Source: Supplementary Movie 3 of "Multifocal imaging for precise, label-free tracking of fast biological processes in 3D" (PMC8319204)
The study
The authors build a microscope system that records four focal planes at once on one camera, by splitting the light into four paths with lenses of different focal power. They use it to film moving specimens of very different sizes, from whole animals to single sperm cells.

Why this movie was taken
It is one of a set of example recordings of living specimens. It shows a crawling Amoeba proteus in a 150 µm deep chamber, 10x magnification, dark-field microscopy. There is no label and no treatment; the colours appear to be a false-colour scale of scattered-light intensity (no colour key is printed). Five panels show the same cell at the same time: the four left of the white line appear to be the four focal planes (their depth order is not labelled), and the one on the right the extended depth-of-field image computed from them. Clock in seconds, from 0 to 24.4 s, about 0.06 s between distinct frames; many frames are repeats. Scale bar 100 µm.

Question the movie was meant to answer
How does a crawling amoeba look over time in each focal plane and in the image combined from them?

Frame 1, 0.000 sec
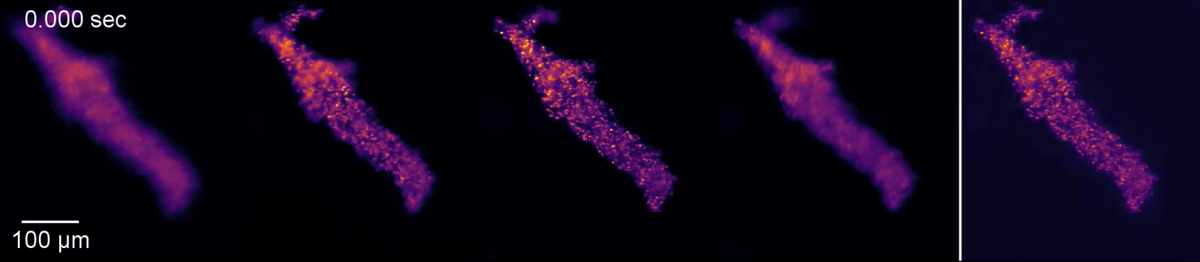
This is a single Amoeba proteus, a giant cell that crawls by making its cytoplasm flow. From other work, a fluid, granule-rich endoplasm streams through a tube of stiffer ectoplasmic gel. Beneath the membrane, an actin-myosin cortex contracts and pressurises the interior, driving endoplasm into advancing pseudopods. There it gels into new tube wall, while gel at the tail, or uroid, liquefies and rejoins the stream. Without a label, the contrast comes from light scattered by organelles, probably crystals, vesicles and food vacuoles, so these granules can serve as natural tracers of flow. The four simultaneous planes test whether this flow and the cell's changing shape can be followed through its depth.

At the start the cell is stretched along one axis, roughly 400 µm long, as in an amoeba committed to one main direction. Its granules are sharp in the two middle planes and blurred in the outer two, so most of the resolvable body lies near the middle planes. One end is broad and blunt, probably the leading pseudopod; the other is narrow, knobbly and scatters more strongly, with a thin hooked projection and a side bulge nearby, suggesting a uroid with retracting pseudopods. A single frame cannot confirm this polarity or show streaming.

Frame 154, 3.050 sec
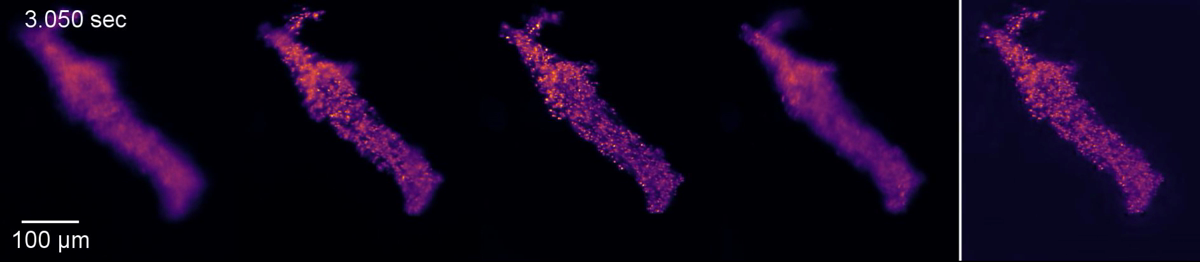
The amoeba is crawling with its broad end in front, because endoplasm is streaming forward into it. Granules along the body's core travel toward the broad end at roughly 10–25 µm/s, while those along both flanks shift only 2–3 µm in 3 s. Flow inside a nearly stationary tube is therefore directly visible, as known from other Amoeba proteus, whose sol layer flows while the gel layer is fixed (PMC3734023). The bright granule cluster in the notch behind the swollen region and the side bulge both hold their places, so they probably belong to this gelled wall.

The front advances about 15 µm, or 5 µm/s, mostly along one flank, so it flares sideways while its other corner gains only about 5 µm. The knobby tail end follows by about 12 µm and granules at its base by about 20 µm, whereas the hooked projection trails at only about 6 µm, as expected of a side branch being drawn into the uroid.

Contraction at the rear probably drives this flow, but pressure release or gel contraction at the front could also contribute; granule motion alone cannot separate them.

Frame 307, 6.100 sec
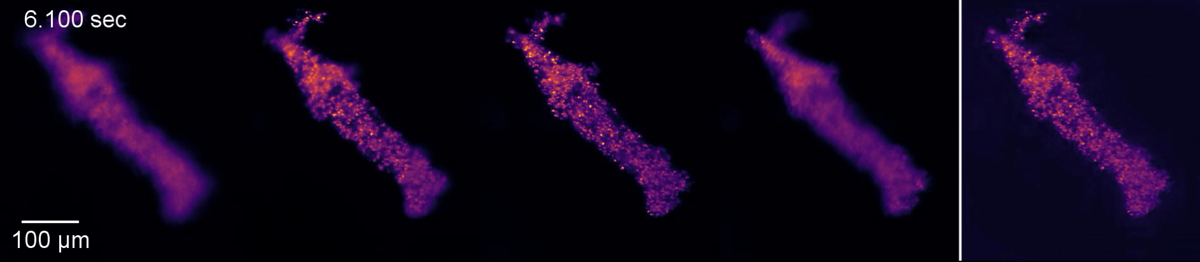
The amoeba keeps building its front along one flank while the rear follows. The front's outer corner gains roughly another 10–15 µm, but the opposite corner advances only slightly, so the tip fans out, perhaps because the cortex there resists less. The tail moves forward about 10 µm as the notch cluster and side bulge hold nearly still, supporting the idea of a tube wall anchored while the cell's contents and tail move past it.

New is a granule-poor gap inside the swollen region. It emerges around 4 s, becomes distinct by 5 s, then shifts a few micrometres forward to reach roughly 20–25 µm across. It also shows faintly in an outer plane, so it is probably a body that excludes granules: the contractile vacuole, a clear food vacuole or the nucleus. Contractile vacuoles usually fill over minutes, so such quick emergence more likely means that flow carried this body into view or swept covering granules away. A temporary gap in the stream remains possible.

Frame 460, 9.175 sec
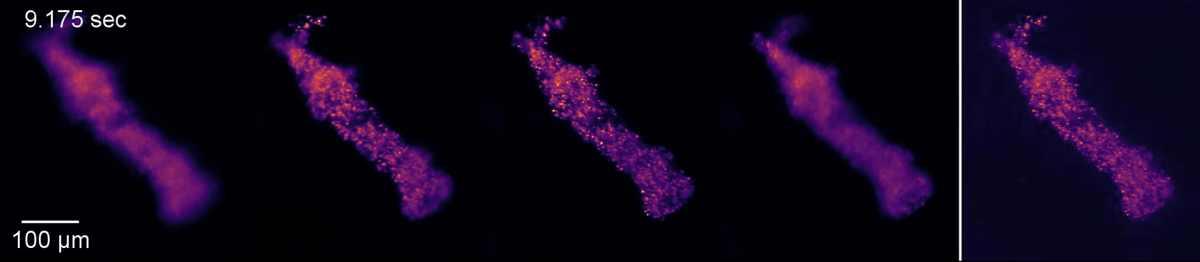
The amoeba's endoplasm carries a granule-poor zone forward past the stationary wall. The gap that sat in the swollen region starts to move at about 6 s and slides continuously toward the front, in a middle and an outer plane alike. It covers roughly 65–70 µm by 9.2 s, about 20 µm/s, several times faster than the front advances. Granules in the core stream forward at a similar 10–20 µm/s, so this is transport with the stream rather than a chance pattern. On the way the gap loses its round outline and by about 8.7 s spreads into a broader clear patch just ahead of the swelling, near one flank. That favours a granule-poor parcel of endoplasm over a single vacuole or nucleus, though overlying granules could mask a body.

The side bulge, notch cluster and opposite flank move only a few micrometres, as expected of gelled ectoplasm, although the cluster dims by the end. Granules at the tail base move about 10 µm forward and the front's outer corner gains a similar distance, so the cell translocates at roughly constant length.

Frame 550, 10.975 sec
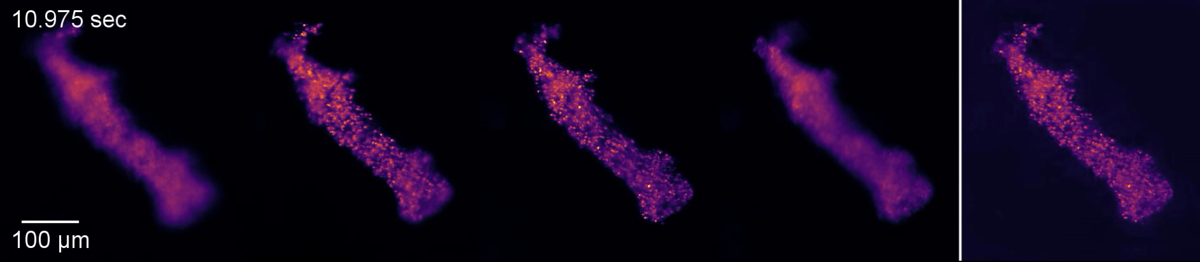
The amoeba's body begins to swing sideways, while endoplasm still streams forward inside it. From about 9.5 s, and abruptly from 10.4 s, tail and trunk shift toward the flank opposite the side bulge, peaking near 17 µm/s. By the end of the interval the hooked projection and trunk have moved about 10–15 µm sideways but only a few micrometres forward; the front shifts less, about 5 µm. The flank ahead of the bulge therefore sinks because the whole trunk is displaced: the opposite flank moves outward by a similar distance and trunk width hardly changes. The rear may have come loose and pivoted about a better-attached front. Tension or flow in the medium could also move it; a slight shift of the field could add to it, but cannot explain the bending.

Core granules keep flowing toward the front at about 10–15 µm/s until the swing. The granule-poor zone is last distinct at about 9.5 s, after which granules fill it, as if the parcel had mixed into the stream.

The bulge is carried sideways about 10 µm with the trunk. A dark crease appears at its base after about 10.4 s, probably surface folding as the trunk bends, though shifting granules could mimic it.

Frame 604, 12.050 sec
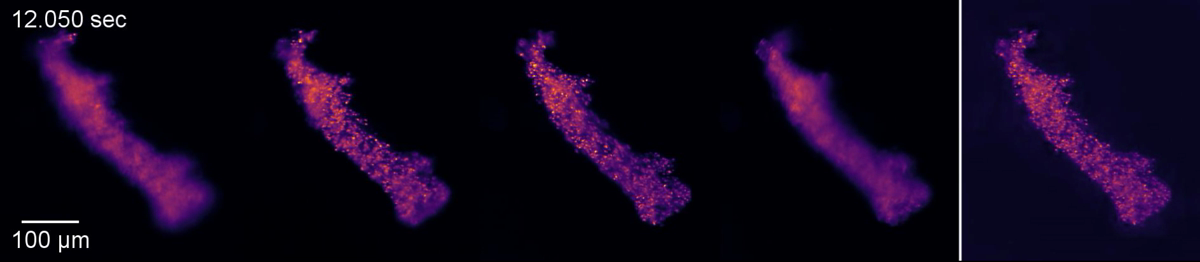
The amoeba's whole trunk keeps swinging sideways and bows into a curve, while its front nearly stalls. Trunk and tail move another 10–13 µm toward the flank opposite the side bulge in 1.1 s and the front only about 5 µm, so the body bends behind a slower front; the motion is already decelerating. Both flanks travel the same way, one turning concave as the other bulges outward, and the trunk narrows by only about 5 µm. The side bulge and bright granule cluster ride along, and the hooked projection moves mostly sideways, only about 5 µm forward.

The concave flank is therefore made mainly by displacement of the body rather than local inward contraction. Release of rear attachments, uneven cortical tension or a push from the medium could each produce the swing. The small narrowing leaves room for some actomyosin contraction, which nothing here reports.

The shoulder near the front keeps its place as the opposite flank moves away, so the cell is widening there by about 10 µm and the shoulder stands out more. Endoplasm still streams forward in the trunk's core, so cytoplasm is probably already being stored there. Granules on the concave flank sharpen in one outer plane, suggesting that this side also moves in depth.

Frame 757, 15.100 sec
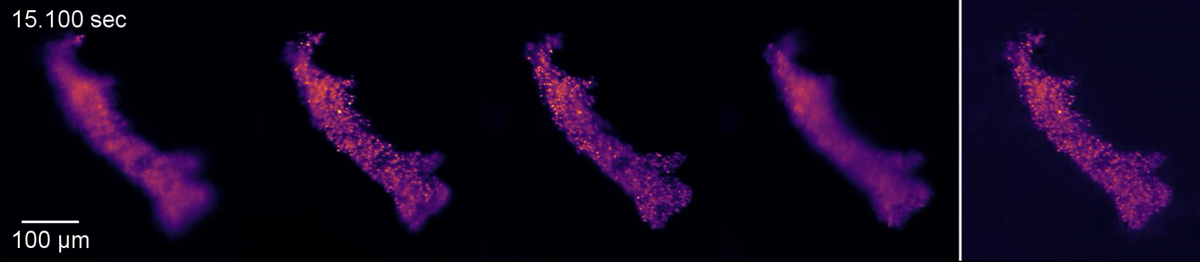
The amoeba is opening a second advancing front by turning part of its endoplasmic stream sideways. The shoulder near the front pushes out steadily from about 12.5 s and becomes a distinct lateral pseudopod by 14 s, gaining roughly 20–25 µm in all. Granules leave the trunk's core and stream into the lobe at about 5–10 µm/s, so cytoplasm is filling it rather than membrane alone folding outward. The original tip gains only a few micrometres, so the front now looks forked.

The tail still moves about 10–15 µm forward, consistent with pressure from the rear driving cytoplasm through a locally weakened cortex, though solation or detachment of the cortex at the shoulder could have started it. The sideways swing of the trunk stops by about 12.7 s, and the rear and trunk then drift 5–10 µm back toward the lobe's side. The lobe therefore extends after the bend has formed, and its growth is not just the cell's swing.

A granule-poor patch appears near the lobe's base from about 14 s; it could be a clear stretch of stream or a vacuole.

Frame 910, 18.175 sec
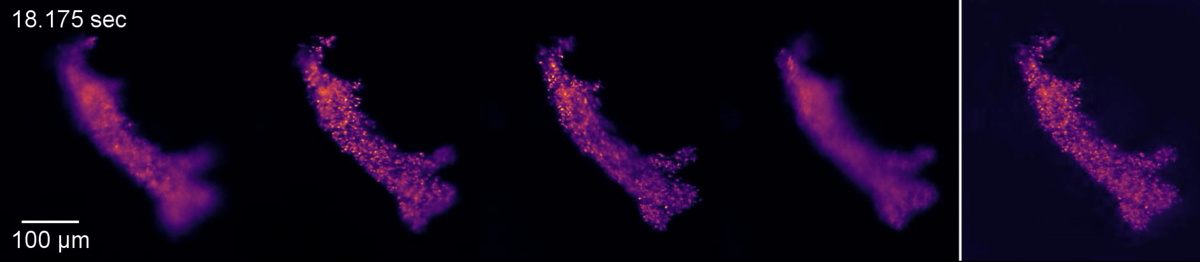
The amoeba keeps feeding its lateral pseudopod while its rear follows. Endoplasm streams along the trunk and bends into the lobe, where granules move at roughly 10–15 µm/s, faster than the tip advances. The lobe's tip gains about 20 µm and a deeper cleft separates it from the original front, whose near corner gains about 10 µm and far corner about 5 µm. The lobe is thus taking most of the visible flow, although the fork persists.

The trunk is no longer held still: the side bulge and flank granules shift about 8–13 µm, mostly forward and partly toward the lobe's side, until about 17.2 s. The wall is therefore probably sliding or pivoting, perhaps because its adhesions have loosened. It moves at only 3–4 µm/s, so core granules still outrun it and the two-layer organisation holds. Part of the lobe's advance may be carriage by this motion, but the inflow shows that it is also extending.

The hooked projection moves about 20 µm, mostly before 17.2 s, partly sideways with the trunk, so the tail still shortens toward the body. Rear contraction fits this, but traction from the new lobe could also pull the body.

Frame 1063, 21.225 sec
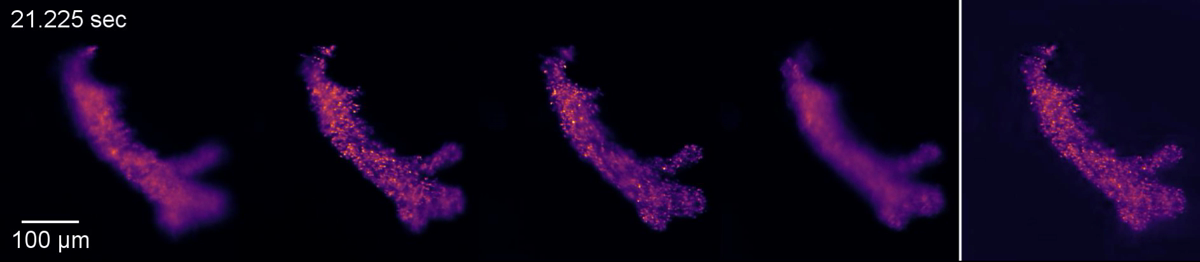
The amoeba is dividing its forward flow between two narrow pseudopods. Granules in the trunk's core stream forward at about 8–15 µm/s and split, some entering the lateral lobe and some the near corner of the original front, at roughly 5–10 µm/s in each. The lateral lobe gains about 10 µm and slims into a finger. The near corner gains nearly twice as much, about 20 µm, and rounds into its own lobe, while the far corner does not move and a shallow notch now sets it apart. The cleft between the lobes deepens, partly because both tips advance and partly because its base recedes, as if cortex there were gelled or pulling inward.

Behind them, the tail moves about 13–17 µm forward, but the trunk wall advances only about 2–8 µm and is again displaced 5–12 µm sideways, away from the finger. The rear is thus closing in on a wall that slides little along its length, and the cell must shorten along its main axis. The concave flank becomes finely serrated ahead of the bulge. This is probably surface wrinkling as cortex contracts, which is known at the rear of crawling Amoeba proteus (PMC9986612), though passive compression by bending and the advancing rear could do the same.

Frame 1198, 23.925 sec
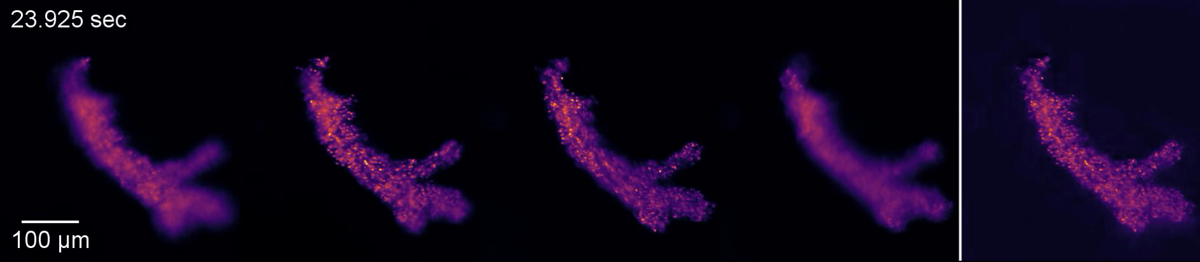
The amoeba's advance is starting to favour one pseudopod, although both are still fed. The near corner of the original front gains roughly 15 µm and lengthens into a blunt lobe, while the lateral finger's tip gains only about 2 µm and swings away, widening the cleft; the far corner hardly moves. Granules continue to stream into the finger at about 5–8 µm/s, so it is not sealed off. Its cortex may have stiffened, or the inflow may thicken it or be balanced by return flow; under 3 s is too short to call a winner.

The trunk bows further: the hooked projection and side bulge move about 15–20 µm sideways, away from the finger, but only about 5–10 µm forward. The rear is therefore now displaced more than it is drawn in. The concave flank stays serrated, so wrinkling persists as the cell bends and shortens.

The planes add that the cell is not flat. Mid-trunk granules are resolved in one outer plane, where both pseudopods and the knobby tail end blur, while those ends are sharper in the next-but-one plane. The trunk probably arches away from both ends in depth, perhaps lifted between attachment points, though adhesion itself is not visible.

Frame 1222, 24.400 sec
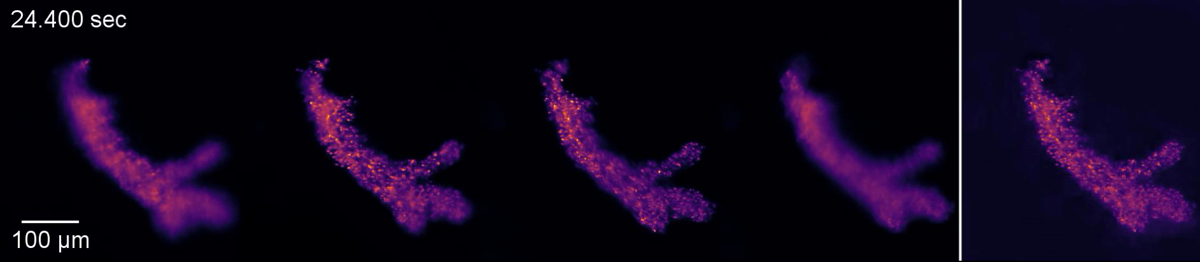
The amoeba holds its shape over this last half-second, yet its endoplasm keeps streaming. Both pseudopods, the stalled far corner and the serrated flank stay within about 2–3 µm of their places, too short a time to say whether crawling has slowed. Inside this nearly fixed outline, granules in the trunk's core move forward at roughly 8–15 µm/s and enter the finger, with slower motion toward the blunt lobe. Supply to the front therefore continues even though the finger's tip barely advances.

The trunk's granules are still resolved in the outer plane where both pseudopods blur, and the knobby tail end blurs there too, which supports an arched trunk rather than a simple tilt. The hooked tip is fairly sharp in that plane, so this side branch probably lies near the trunk's depth although the tail end beside it does not.

The recording ends with the fork unresolved: the cell has redirected its advance into two pseudopods, but whether one will capture the flow remains unknown.

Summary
A crawling *Amoeba proteus*, from other work, advances by driving fluid endoplasm through a gelled ectoplasmic tube (PMC3734023) under actomyosin pressure (PMC9986612). Here the flow is directly visible: core granules stream forward at roughly 10–25 µm/s while granules in the flank walls barely move. A granule-poor zone carried about 65–70 µm between 6 and 9.2 s gives an independent 20 µm/s. The cell first advanced as a single broad front at about 5 µm/s, with its uroid following (0–9 s). From 10.4 to 12.7 s the trunk and tail swung about 20–30 µm sideways and the front less, bowing the body so that one flank turned concave. A shoulder on that side became a lateral pseudopod by 14 s as part of the stream turned into it. By 21 s the original front had itself split into a rounded lobe and a stalled corner, and the stream fed both lobe and finger. In the last seconds the lobe outpaced the finger, but the competition was unresolved at 24.4 s. The cell became shorter, curved and forked. Flow is seen; contraction is inferred.

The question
The movie answers it clearly for appearance, but only partly for three-dimensional shape. At 0 s, granules are resolved in the two middle planes and blurred in the outer two. By 12.05 s some mid-body granules sharpen in one outer plane, and from about 18 s much of the trunk is resolved there while both pseudopods and the knobby tail end blur. The amoeba therefore changes its depth posture as it turns. The combined image keeps granules of trunk, tail and pseudopods sharp together throughout, making the outline and fork easy to follow, but it discards which depth each part occupies. Without a labelled plane order, which way the trunk arches is unknown.

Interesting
The trunk swung sideways before the lateral pseudopod grew on the side that had turned concave. Both flanks moved together and the trunk narrowed by only about 5 µm, so local contraction of that flank is not the main cause. Loosened rear attachments, uneven cortical tension or motion of the medium could each explain it, and bending may have redirected flow into a weak cortex. The order is fairly certain, the cause is not. Imaging adhesion, myosin and F-actin, with free beads in the medium, would test it.

The trunk separated in depth from both ends of the cell, which favours an arch over a simple tilt; I am fairly confident of the separation. Calibrated depth maps with interference-reflection imaging would distinguish a lifted trunk from raised ends.

The tail end advanced roughly 105 µm along the cell's axis, while the original front's far corner gained only about 25 µm. The outline area stayed within about 5%, so flow into the two new lobes could account for most of the mismatch, though thickening is not excluded. Volumetric reconstruction with granule velocimetry could balance it and show whether one pseudopod eventually captures the flow.

